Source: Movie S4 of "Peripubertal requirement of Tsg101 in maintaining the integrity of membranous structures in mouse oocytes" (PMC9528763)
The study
Tsg101 is a component of the ESCRT-I complex, which acts in endosomal sorting and other membrane events. The authors delete it in mouse oocytes by crossing floxed Tsg101 mice with Zp3-Cre mice, and compare oocytes from females of different ages with oocytes from floxed controls without Cre.

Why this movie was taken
It is one of four recordings of in vitro maturation, covering two age groups and two genotypes. This one shows Tsg101-deleted (d/d) oocytes from Group II, peripubertal females aged 28 to 35 days; the matching figure gives 33 days. Oocytes were collected at the germinal vesicle (GV, prophase I) stage after hormone priming, cumulus cells were removed, and they were cultured in M16 medium under oil at 37°C. Single panel, transmitted light, no fluorescent marker. Images were taken automatically at 1-h intervals on a JuLI time-lapse microscope; the methods state 12 h of recording, but the file holds about 19 distinct images, so the exact span is uncertain. No clock or scale bar is visible in the first and last frames.

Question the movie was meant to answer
How do these oocytes look and behave over hours of culture, and do they all behave alike?

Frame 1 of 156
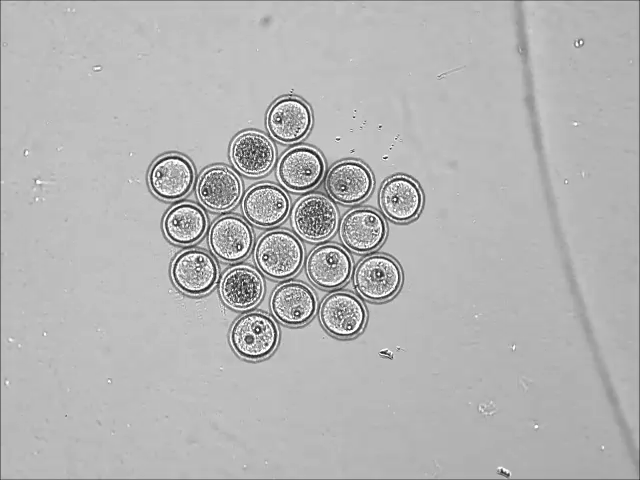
These are fully grown mouse oocytes, each wrapped in its zona pellucida and stripped of the cumulus cells that supported it. In the follicle, cGMP passing in from the somatic cells keeps oocyte cAMP high and CDK1 inactive, holding the cell in prophase I. Taken out into culture, a competent oocyte normally lets cAMP fall, activates CDK1 and breaks down its germinal vesicle (GV), then builds a spindle and extrudes a first polar body; in one time-lapse study of denuded mouse oocytes these two steps came at about 1 h and 8.5 h (PMC10239409). Zp3-Cre deletes Tsg101 while the oocyte is growing, so the movie asks whether cells that grew with failing ESCRT-I can still mature, or even survive.

Most of the 20 oocytes still look arrested in prophase: a single refractile nucleolus marks the GV, off-centre in many, within pale, fine-grained cytoplasm. The oocytes fill their zonae and none shows a clear polar body. But they are not alike. Three have coarse, dark cytoplasm with no discernible nucleolus, and a fourth is darkened but keeps one. These may already be degenerating, though transmitted light alone cannot prove death, nor show whether the hidden GV has broken down. The lowest oocyte holds a second, darker round body beside its nucleolus, probably a vacuole or inclusion.

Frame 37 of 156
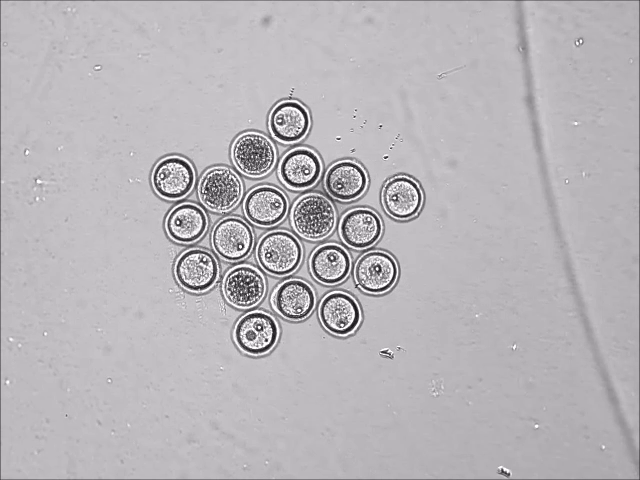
The pale oocytes come away from their zonae while staying in meiotic arrest: all 16 still show a nucleolus, so none has clearly broken down its GV. At one image per hour this is about 1 to 3 h into culture (the first image is held three times as long as the others, so the exact start is unclear). By the same point about four fifths of the matched floxed controls (Movie S3) have already lost their nucleolus, so the deleted oocytes are late.

The pale oocytes lose roughly a tenth of their radius and the perivitelline space opens, most clearly as a crescent beside one oocyte low in the group. A refocus thickens the dark rim and may exaggerate this. Control oocytes contract by a similar amount in the same step, so it is probably not a sign of damage: in mouse oocytes, the attachment to the zona that fixes their size is released when maturation is triggered (PMC5429605). Here that release apparently goes ahead without GV breakdown. A shift in the medium could add to it.

The coarse, dark oocytes barely shrink, perhaps because they have lost membrane integrity or volume control. The fourth, darkened oocyte has now joined them: its cytoplasm has coarsened and its nucleolus can no longer be clearly seen. Degeneration is more likely than GV breakdown, though clumped organelles could simply hide the nucleus.

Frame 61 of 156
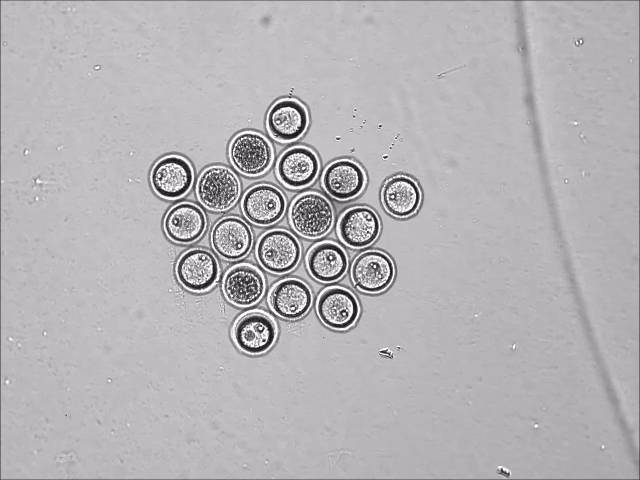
The pale oocytes remain held in prophase I. Every one of the 16 still shows a nucleolus, though it is faint in the topmost cell. At one image per hour this is about 3 to 5 h into culture. In the matched floxed controls almost no nucleolus is left by now, so slow GV breakdown is a weaker explanation than a real block; it is still too early to expect polar bodies in either group. CDK1 is probably not being activated. Oocytes that grew without Tsg101 may have built up too little cell-cycle machinery, or poor endosomal sorting of receptors may keep cAMP high. The movie cannot separate these.

Volume loss has almost paused. The outer edge of the pale cells moves in by only about 1 to 2% in radius, much as in the controls. In several, most clearly the lowest and topmost, the dark rim widens and the clear cytoplasm inside it narrows, which points more to a change in their refraction than to further collapse.

The GV is not fixed in place. In the upper of the central oocytes its nucleolus moves inward, from about half to about a third of the radius from the centre, so something in the arrested cytoplasm can still shift it, unless the cell has simply rolled.

The lowest oocyte keeps its second round body, which favours a stable inclusion. The four coarse oocytes change little, and no pale cell has joined them, so degeneration is not spreading through the group.

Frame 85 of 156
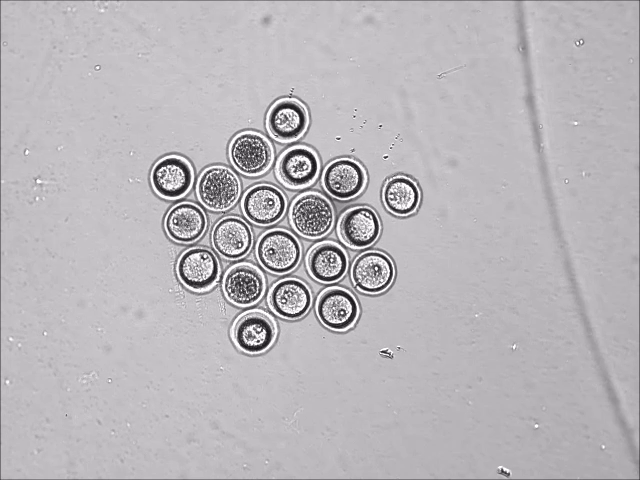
Meiotic arrest holds, but some pale oocytes are now losing volume much faster than others. At one image per hour this is about 5 to 7 h into culture, still before polar bodies are due; the matched controls have none yet either. Most pale cells still show a nucleolus, long after control cells lost theirs. In the topmost, leftmost and lowest cells it is hard to make out, more likely hidden by condensed cytoplasm than lost through GV breakdown.

The lowest oocyte and the one just below the topmost shrink most, losing about a tenth of their radius behind a thick dark rim, while pale cells in the centre change by no more than a few per cent. They share one medium, so rising osmolarity alone cannot explain this. The shrinking cells probably regulate ions or osmolytes poorly, perhaps because failed endosomal sorting disturbs their membrane transporters.

GVs move in different directions. In one lower oocyte the nucleolus shifts from the lower cortex toward the cell's side, so the GV has moved or the cell has turned. In the oocyte to the right of the central coarse one, the GV is pressed against the cortex: its nucleolus sits in a clear, flattened lens under the membrane, and the cytoplasm is retracting from the opposite side of the zona. The pressed nucleus, still with its nucleolus, is a further sign that this cell is in prophase.

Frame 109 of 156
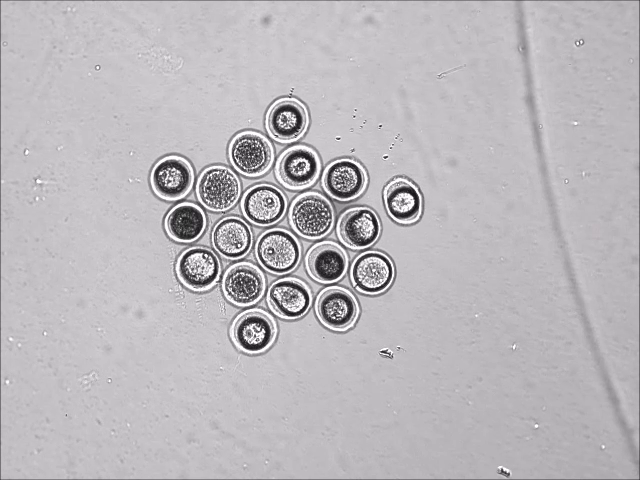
Arrest is now giving way to degeneration in some of the pale oocytes, at about 7 to 9 h. Two that recently showed a nucleolus, one just below the leftmost cell and one right of centre, turn dark and granular and then become dense, hiding their nucleoli. A lower-right oocyte, whose nucleolus was plain an image earlier, also shrinks, darkens and loses it. Degeneration is therefore no longer limited to the original four. The two densest cells are condensed rather than coarse, perhaps a different or earlier stage of dying. Failed membrane repair, an ESCRT function in other cells (PMC9622947), is one possible cause.

Shrinkage does not simply predict this: the strongly contracted oocyte below the topmost has not darkened to this extent, while the dense one at the left had shrunk only modestly. Another lower oocyte becomes teardrop-shaped, its point forming on the side to which its nucleolus had moved. In the right-hand cell the cortex bulges over the flattened GV. The isolated oocyte pulls to one side of an elongated zona, with no clear polar body.

One pale oocyte at the right of the group loses its central nucleolus between two images without darkening or condensing. It now looks like a control oocyte after GV breakdown, so late release from prophase is the simplest reading, though a nucleolus out of focus is possible. Three central oocytes and one at the lower left clearly remain in prophase.

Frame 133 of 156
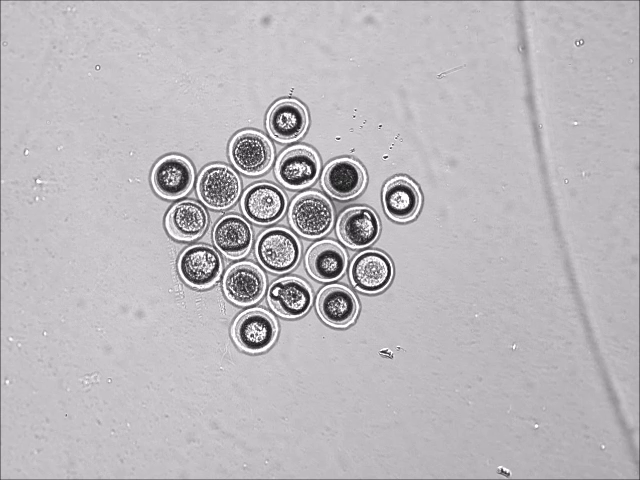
Degeneration now reaches oocytes that were plainly in prophase, at about 9 to 11 h. The dense oocyte below the leftmost darkens further, then abruptly turns paler and coarse-grained, lying off-centre in its zona. This supports condensation as an earlier stage of dying; its plasma membrane has probably failed, letting the contents disperse. The central oocyte left of the middle is pale until late in the interval, then turns dark and granular and pulls away from one side of its zona, with a trace of its nucleolus still visible. The dense cells passed through the same granular stage, so it is probably starting down the same path, and it degenerates straight from prophase arrest.

The upper-right oocyte condenses into a uniformly dark cell, while the dense one right of centre stays shrunken and lightens in its middle. The strongly contracted cell below the topmost finally buckles.

The teardrop oocyte pushes out a clear, refractile knob, and in the right-hand cell the clear cap over the flattened GV begins to stand out from the cell. Both form where the nucleolus was last seen. In the matched controls about half the oocytes now carry a polar body, but these two cells never visibly broke down their GVs, so blebs at a weak cortex, perhaps carrying nuclear contents, are likelier.

Two central oocytes still keep a nucleolus, so arrest can outlast their neighbours' collapse. The pale oocyte at the right of the group shows no polar body, so if it left prophase it has not completed meiosis I.

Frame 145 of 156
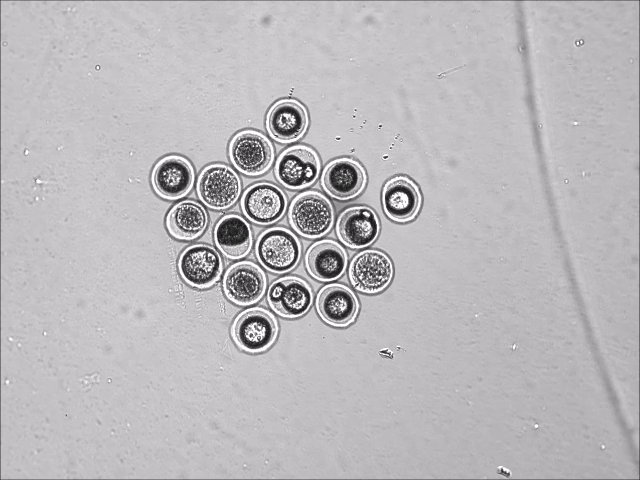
Oocytes are now failing by at least two routes within one imaging interval, at about 10 to 12 h. The pale oocyte at the right of the group loses its dark rim, fills its zona and turns coarse in a single step, as if its membrane stopped acting as a barrier and the cell swelled. It had stayed pale and smooth for four images after losing its nucleolus, so late GV breakdown followed by death fits better than slow degeneration, though this is not proven.

The oocyte left of centre, dark and granular one image earlier, contracts into a dense mass at one side of its zona. It repeats the order seen in its neighbours, granular darkening and then condensation. So one route runs through condensation and the other goes straight to coarse, swollen cytoplasm.

The buckled upper oocyte pinches into a large and a small lobe, the teardrop cell's knob rounds up behind a narrow neck, and the right-hand cell's clear cap becomes a small rounded lobe. Local cortical weakness or uneven contraction probably drives this. Most control oocytes carry a polar body by now, but these three lobes come from shrunken or deformed cells with no sign of GV breakdown, so none is convincing as a polar body.

Two central oocytes still keep a nucleolus, so prophase arrest persists beside dying neighbours. In the upper one the nucleolus now lies much nearer the centre than at the start.

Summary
A fully grown mouse oocyte stays in prophase I while high cAMP restrains CDK1. Once freed from its follicle, a competent oocyte breaks down its GV at about 1 h and extrudes a polar body at about 8.5 h in one time-lapse study (PMC10239409). Nearly all of these Tsg101-deleted oocytes fail the first step and none convincingly completes the second. Times assume 1 h per image; there are 11 images and the first is held longer, so the end lies at about 10 to 12 h.

At the start, 16 of 20 were pale with a nucleolus and four were dark or coarse; the fourth lost its visible nucleolus by 1 to 3 h. The 16 pale cells came away from their zonae in the first step, as controls do, and all still showed a nucleolus at 3 to 5 h. By 5 to 7 h some shrank much faster than others. From about 7 to 9 h pale oocytes degenerated: some darkened, became granular and then dense, one stayed pale for hours and then turned coarse, and three pushed out lobes. At the end two central oocytes still clearly held a nucleolus. Arrest came first and degeneration followed, probably through failing control of volume and membrane.

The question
The movie answers much of it. The oocytes mostly stay in meiotic arrest and then deteriorate, but not alike: some are abnormal at the start (frame 1), most hold their GV well past the usual time of breakdown (frames 61 and 85), and later cells shrink, darken, bleb or coarsen at different times (frames 109 to 145), while two remain in prophase. One may have broken down its GV late. None shows a convincing polar body. In the matched floxed control (Movie S3), about four fifths have lost the nucleolus by the second image and most carry a polar body by the last, so the arrest and late collapse are not simply the culture. Most deleted oocytes of the other age group (Movie S2) also extrude polar bodies, so the failure depends on age as well as genotype. These are single recordings, and without a DNA or spindle marker, GV breakdown in obscured cells and cell death remain inferences.

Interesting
1. Arrested GVs still move. Many start off-centre, but so do many in the control, so position alone does not explain the block. In one lasting prophase cell the nucleolus moves from about 0.6 to 0.2 of the radius, and in a lower-right cell it also moves inward before that cell darkens (frame 109). Actin centres the mouse oocyte nucleus (PMC7054987), so that machinery may still work here; cell rolling is the alternative. Test: track the GV in 3D with Hoechst, add cytochalasin D, and measure CDK1 activity and cAMP.

2. Early shrinkage is shared with controls, but late shrinkage is not: control radius stays steady after the first hours, while here the group's median falls by about a fifth (frames 61 to 145). The two lasting prophase cells shrank little, but other little-shrunken cells died, so volume control may help without being enough. Uneven residual TSG101 is one explanation. Test: track volume with a membrane-impermeant dye such as propidium iodide, challenge osmolarity, then immunostain each cell for TSG101.

3. Three oocytes make lobes without an apparent division (frames 133 and 145). In two, the lobe forms where the nucleolus was last seen, one of them over a GV pressed flat against the cortex since frame 85. I am fairly confident these are blebs; that they carry nuclear contents is a guess. Test: image live chromatin, tubulin and F-actin, and try inhibiting myosin II.

